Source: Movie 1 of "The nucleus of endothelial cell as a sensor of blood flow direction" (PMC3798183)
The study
The authors grow human umbilical vein endothelial cells (HUVECs) on fibronectin-coated glass in microfluidic perfusion chambers, apply controlled shear flow, and follow how each cell's internal organelles are arranged relative to the flow direction.

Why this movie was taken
It is part of the basic description of confluent HUVECs exposed to a shear stress of 14.5 dyn/cm2, with no drug treatment. Flow runs from left to right. Left panel: inverted fluorescence (dark = signal) of the Golgi marker p23-eGFP (Methods list it as P23-YFP). Right panel: brightfield, overlaid with coloured arrowheads, vectors giving the position of the Golgi relative to the cell nucleus. The colour bar gives the polarization angle: +90° (red) means the vector from nucleus to Golgi points directly against the flow, -90° (blue) directly along it; yellow-green is near 0°. The printed clock runs from 0 to 300 min; 61 frames imply about 5 min per frame. A scale bar is drawn, but its length is not given in the text available.

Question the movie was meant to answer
Does the position of the Golgi relative to the nucleus change under flow, and if so, in which direction and over what time?

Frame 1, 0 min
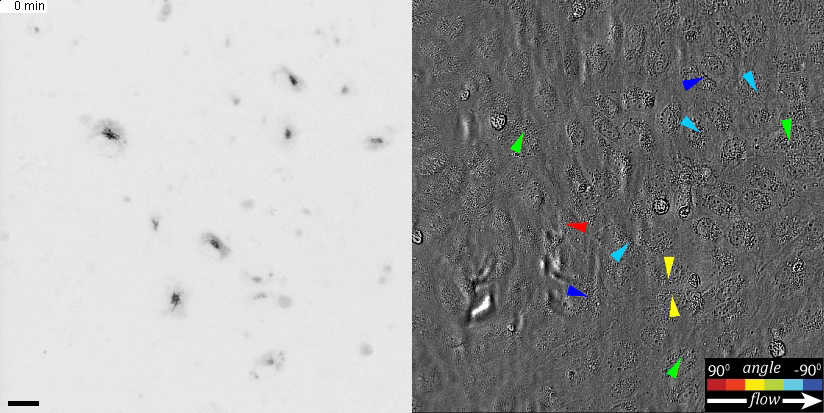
Human umbilical vein endothelial cells form the inner lining of a vessel and sense the drag of flowing fluid. In this confluent monolayer, neighbours hold each cell in place, so polarity can show in how the organelles are arranged inside the cell rather than in open migration. The Golgi is normally a compact ribbon beside the nucleus, gathered near the centrosome by dynein moving along microtubules, and its side of the nucleus gives the cell an internal axis that can bias secretion and trafficking. Endothelial cells are known to sense shear through junctional complexes, integrins and other surface sensors. The experiment asks whether 14.5 dyn/cm2 reorients that axis.

At the start, the layer shows no common polarity against the flow. p23 marks the Golgi in only a scattered minority of cells, mostly as compact juxtanuclear bodies, some with fainter surrounding signal. Of the 11 nucleus-to-Golgi vectors, only one points strongly upstream, two lie almost across the flow, and the other eight lean downstream to varying degrees. That downstream lean may be chance in so few cells. The granular cell bodies seen in brightfield are not visibly elongated along the flow, consistent with cells not yet adapted to it.

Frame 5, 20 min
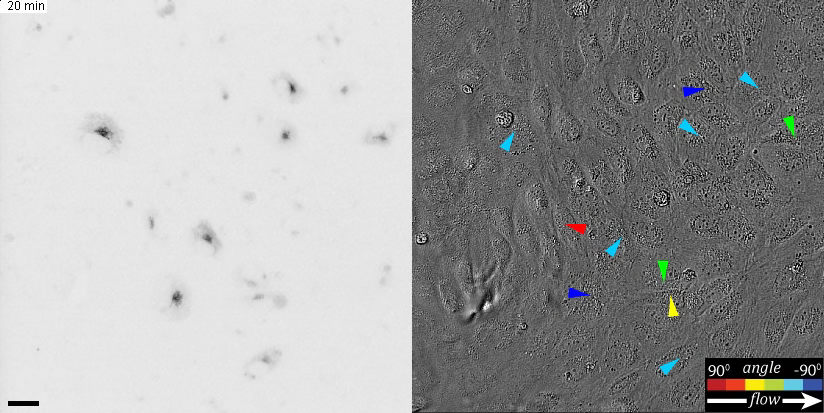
Twenty minutes of shear have not turned the cells' internal axis against the flow. Ten of the 11 nucleus-to-Golgi vectors still point downstream or nearly across the flow, and the single upstream one was upstream from the start. The few shifts are small and go the other way: two cells turned one angle class further downstream by 5 min and stayed there, while a third has only just crossed a class boundary. In so few cells this is more likely ordinary wandering of Golgi and nucleus than a directed response.

The p23-marked Golgi stays beside the nucleus and changes outline only subtly. In one central cell it moves slightly upstream, yet its vector still points downstream, so the nucleus probably shifted with it.

In other endothelial studies, shear triggers signalling within seconds to minutes. Repositioning organelles is probably slower because cytoskeletal forces must move the Golgi, the nucleus or both. The cells show no clear alignment with flow; their sharper outlines may reflect a focus change.

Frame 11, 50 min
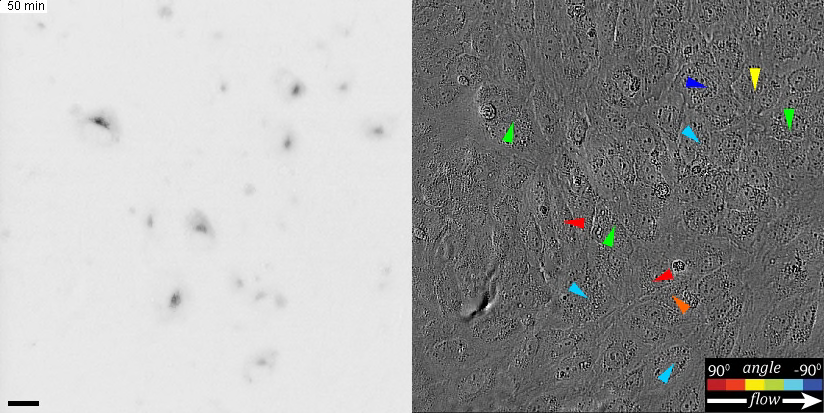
The cells now begin to turn their internal axis against the flow, but not all together. Since 20 min, six of the 11 nucleus-to-Golgi vectors have swung toward upstream by at least one angle class and none has a net turn downstream. Three cells now point clearly upstream, against one before.

The clearest case, in the lower middle of the layer, turns stepwise from nearly across the flow to strongly upstream by 45 min and stays there, as its p23-marked Golgi shifts upstream by almost half a scale-bar length. Its neighbour turns less steadily, and several other cells waver between neighbouring classes, so some small shifts may be noise; one occurs only at 50 min. In the uppermost downstream cell the vector jumps two classes to nearly crosswise in a single 5-min step and then wavers there. Its Golgi hardly moves and no nuclear outline is visible, so a shift of the nucleus or of its estimated position could explain the jump, and this cell is weak evidence for a turn.

The gradual turning fits cytoskeletal forces on Golgi or nucleus, but also drag from the flow pushing the nucleus downstream; these frames cannot separate microtubule motors, actomyosin and passive displacement. The cells still show no obvious elongation along the flow, so polarity changes while shape does not.

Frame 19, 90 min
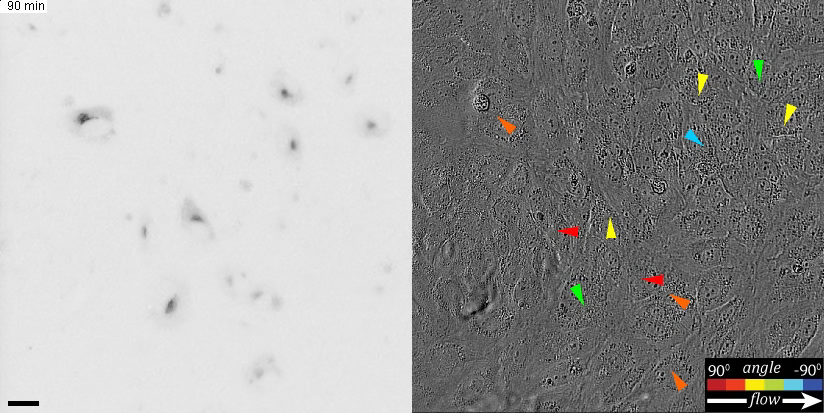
The monolayer is now turning its internal axis against the flow, and the change looks directed rather than random. Eight of the 11 nucleus-to-Golgi vectors have an upstream component, against four at 50 min. Six cells have turned upstream and only one slightly downstream, while the three already clearly upstream have held over these 40 min.

Cells seem to reach it in different ways. Where the fainter p23 signal surrounds the nucleus, it leaves an unlabelled oval that probably marks the nucleus and shows which organelle moves. In the upper upstream cell, the Golgi arches along this oval and gathers at its upstream shoulder while the oval itself barely shifts, as if the Golgi were sliding around the nuclear edge. The cell that pointed most directly downstream turns class by class to just upstream as its Golgi moves upstream past the nucleus. In the lowest cell, the Golgi hardly moves between 65 and 85 min while the oval slips downstream by about a quarter of a scale-bar length and the vector swings rapidly, so here the nucleus moves more than the Golgi.

Downstream movement of a nucleus is what flow drag on it would produce, but cytoskeletal pulling could do the same. The cells still show no clear elongation along the flow.

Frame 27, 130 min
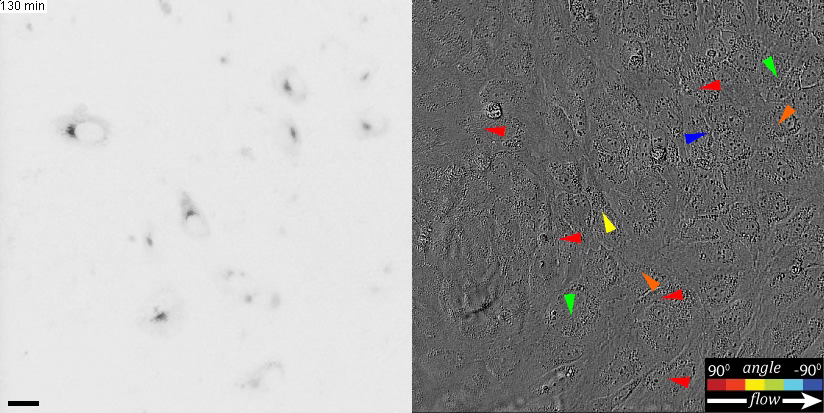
The monolayer is now strengthening its polarity against the flow rather than recruiting more cells to it. The same eight of 11 nucleus-to-Golgi vectors point upstream, but those in the most directly upstream class rise from two to five. One lower cell slips back a single class yet stays upstream, so the orientation looks maintained but not rigidly locked.

The upper upstream cell completes its turn by about 105 min, its p23-marked Golgi compact at the upstream end of the unlabelled oval that is probably the nucleus. The cell that pointed most directly downstream at 50 min swings to strongly upstream by 125 min. Its Golgi and nuclear oval now hardly shift along the flow; instead the Golgi slides across the flow along the upstream edge of the nucleus until it lies directly upstream of it. In the lower upstream part of the layer, another cell's Golgi moves upstream without much reorientation, so its nucleus probably travels part of the way with it.

Not every axis obeys the flow. One cell turns directly downstream by 95 min and stays there, and the uppermost downstream cell leans downstream from 100 to 125 min before returning nearly to crosswise. Perhaps local neighbour contacts or starting geometry override the flow cue in these cells. Cell shape still shows no clear alignment.

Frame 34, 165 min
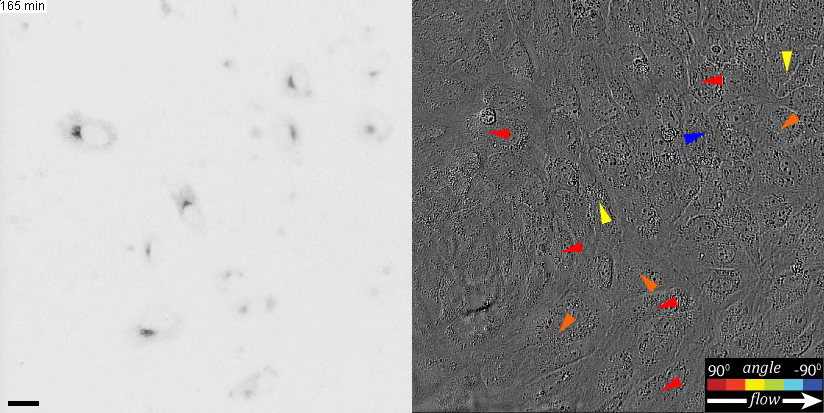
The polarised cells are mostly holding their axis against the flow while one slower cell joins them. In the lower upstream part of the layer, this cell's vector turns steadily from nearly across the flow to clearly upstream by 160 min and stays there. Its p23-marked Golgi gathers into a denser body and moves upstream by about half a scale-bar length, leaving faint signal along the downstream rim of the nucleus. The unlabelled oval that is probably the nucleus shifts only slightly, and also upstream. Downstream displacement of the nucleus therefore cannot explain this turn; the Golgi is overtaking a nucleus that moves more slowly in the same direction, perhaps because dynein pulls it along microtubules or because the whole cell is starting to move.

Ten of 11 vectors now have an upstream component, but the uppermost downstream cell only flickers around the crosswise position, so nine is the safer count. All five most directly upstream cells keep that class, which favours active maintenance over random drift. The central cell's Golgi and nucleus shift together across the flow without reorienting, and the one opposing cell remains downstream. Cell shape still shows no clear alignment.

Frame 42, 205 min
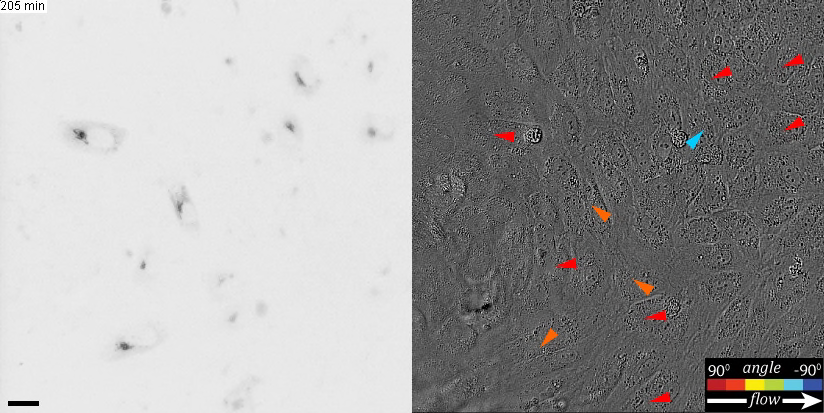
The monolayer has nearly completed its turn against the flow: ten of 11 nucleus-to-Golgi vectors now point clearly upstream, and those in the most directly upstream class rise from five to seven. The uppermost downstream cell, which earlier flickered around crosswise, commits by 170 min; its last step, only at 205 min, is still tentative. The central cell turns upstream by 180 min and holds. Its p23-marked Golgi extends and moves upstream along the edge of the unlabelled oval that is probably the nucleus, while the oval hardly shifts along the flow. Repositioning of the Golgi, perhaps along microtubules, therefore explains this turn better than downstream displacement of the nucleus.

Even the opposing cell turns one class away from directly downstream by 185 min, as its Golgi becomes more compact, though it still points downstream.

Polarity and displacement appear separable. In several lower cells, Golgi and nucleus travel upstream together, whereas in the uppermost central cell both move slightly downstream while keeping upstream polarity. These opposite movements argue against simple stage drift. Cell shape still shows no clear common alignment with flow.

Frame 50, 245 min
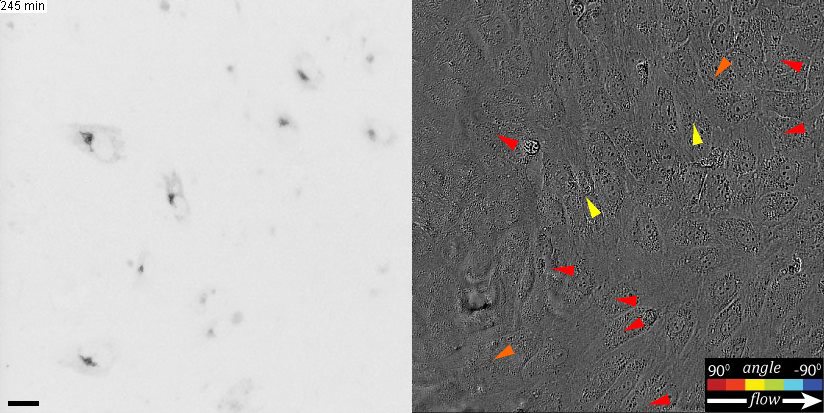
The last opposing cell now abandons its downstream orientation, so all 11 nucleus-to-Golgi vectors have an upstream component, nine of them clearly. That cell turns from downstream to nearly across the flow by 210 min, reaches just upstream of crosswise at 225 min and stays there, while its p23-marked Golgi shifts modestly upstream. Its delay suggests that local conditions slowed the flow response without abolishing it.

Polarity is maintained but still adjusts. The central cell swings back toward crosswise, wavering at a class boundary, while the uppermost downstream cell confirms its tentative turn by holding it.

Several lower cells keep travelling upstream. The lowest upstream cell moves furthest: its Golgi advances by slightly more than a scale-bar length in 40 min and the adjoining unlabelled oval, probably the nucleus, shifts steadily with it, perhaps because the whole cell is migrating. In the lower middle of the layer, two more labelled cells and the unlabelled material around them also shift upstream, so the movement there looks shared between neighbours rather than limited to single cells. The upper upstream cell's Golgi meanwhile drifts slightly downstream, again arguing against stage drift.

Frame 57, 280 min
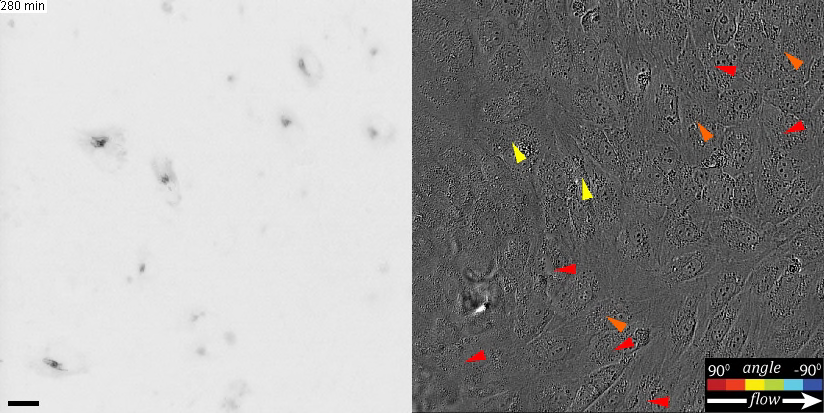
The monolayer now holds its polarity against the flow as a dynamic balance: all 11 nucleus-to-Golgi vectors keep an upstream component and nine still point clearly upstream, but the membership changes. The last opposing cell turns clearly upstream by 265 min and stays there while its p23-marked Golgi barely moves, so its nucleus has probably shifted.

The upper upstream cell does the reverse. Its vector swings from strongly upstream toward crosswise, wavering between 265 and 280 min, as the Golgi moves downstream by about a third of a scale-bar length. The faint oval that is probably its nucleus moves mainly across the flow meanwhile, so both organelles take part and an established axis can be lost under unchanged flow. A rounded granular body lying against this nucleus loses its sharp outline over the same period and could have disturbed it. The central cell swings strongly upstream at 255 min, then returns nearly crosswise by 270 min, as if its axis were weakly held.

The lowest upstream cell keeps its polarity while its Golgi travels more than a scale-bar length upstream and stretches along the flow, probably as the whole cell migrates.

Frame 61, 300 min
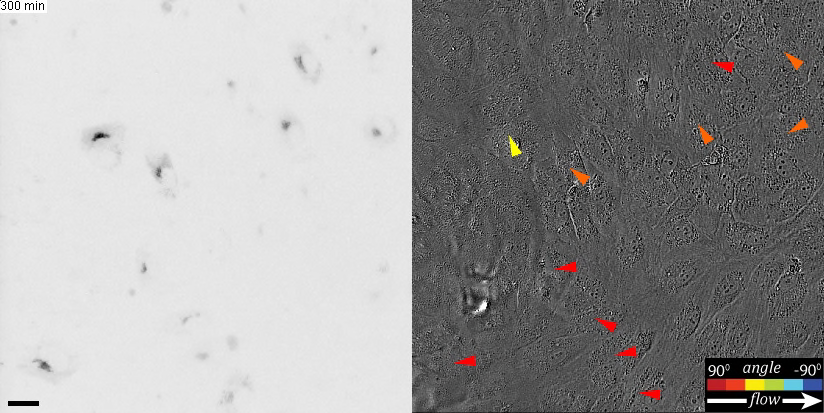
The monolayer ends five hours of shear polarised against the flow but still adjusting: ten of 11 nucleus-to-Golgi vectors point clearly upstream, against one at the start.

The central cell re-enters this group as its p23-marked Golgi moves upstream and across the flow, turning its axis by 295 min. Two frames are too few to call this stable, given its earlier reversal. The upper upstream cell remains nearly crosswise, its Golgi condensed into an arc over one side of the probable nucleus, so compactness alone does not ensure upstream polarity. One cell in the downstream part eases back a class by 295 min as its Golgi shifts slightly downstream, yet stays upstream.

The lowest upstream cell's Golgi keeps advancing against the flow, consistent with whole-cell migration.

Most reorientation took one to three hours, with laggards later, which suggests gradual repositioning of Golgi and nucleus; the movie does not report whether motors, actomyosin or flow drag on the nucleus supply the force. Cell shape shows no common alignment with flow even now, so polarity changed without elongation in this period. Without a no-flow control in this movie, flow remains the likely, not proven, cause.

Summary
An endothelial cell carries an internal axis set by the Golgi's position relative to the nucleus, which can bias secretion and trafficking. The Golgi is normally held near the centrosome by microtubules and dynein, so the axis can turn when cytoskeletal forces move the Golgi or nucleus, or when flow drag displaces the nucleus. At 0 min, eight of 11 tracked HUVECs pointed downstream and one clearly upstream. Twenty minutes of shear changed little. By 50 min three cells pointed clearly upstream; by 90 min eight had an upstream component. The strongest polarity then built up, with eight cells clearly upstream at 165 min and ten at 205 min. The last opposing cell crossed to the upstream side at about 225 min. Individual axes kept fluctuating, yet ten cells were clearly upstream at 300 min and the other nearly crosswise. The monolayer showed no common elongation along the flow, so polarity changed without obvious shape remodelling.

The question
Yes: during flow, the Golgi comes to lie on the upstream side of the nucleus. The movie answers direction and timing clearly for these cells. The frames at 0, 50, 165 and 300 min show 1, 3, 8 and 10 of 11 vectors clearly upstream. Turning becomes evident between 20 and 50 min, is mostly complete by about 205 min, and takes longest in the most opposed cell. Causation is answered only partly: there is no static control, 11 cells from one field are few, and the initial downstream bias may be chance. In zebrafish, endothelial Golgi polarity also follows blood flow and is dynamic and reversible (PMC4895482), which supports flow as the cause. The nucleus is unlabelled, so the vectors rest on the authors' nuclear positions, and the mechanism remains open.

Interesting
First, cells reach the same polarity by different routes. The faint p23 signal outlines probable nuclei in some cells. In the lowest cell the nucleus slipped downstream between 65 and 85 min while the Golgi hardly moved, as drag would predict. In the upper upstream, central and lowest upstream cells, the Golgi instead moved around or past a nucleus that stayed put or itself went upstream. Confidence is moderate, because the outlines are faint. Endothelial nuclei protrude into the flow (PMC11144885), and in the study's air-bubble movie the average axis of 21 cells turns upstream within about 10 min as a bubble passes, so displacing the nucleus may be enough. In its latrunculin and blebbistatin movies, single cells become polarised upstream after the drug, so undisturbed actomyosin seems not to be required. Labelling nucleus and centrosome while blocking dynein or nucleus–cytoskeleton linkage would separate the routes.

Second, the lowest upstream cell's Golgi travelled about four scale-bar lengths upstream, while some other Golgi drifted slightly downstream. This argues against uniform stage drift and suggests upstream migration inside a confluent layer. Two lower-middle cells and material beside them also moved upstream, so the migration may be partly collective. The Golgi's displacement is clear; whole-cell migration is probable. Membrane labelling and tracking could test whether polarity precedes migration.

Third, polarity can be lost during flow: the upper upstream cell was strongly upstream by about 105 min but nearly crosswise by 280 min. Its axis may need continual maintenance, or a neighbouring rounded body may have disturbed it. The reversal is clear, its cause uncertain. Longer recordings with flow stopped or reversed, and mapped neighbour contacts, could test this.

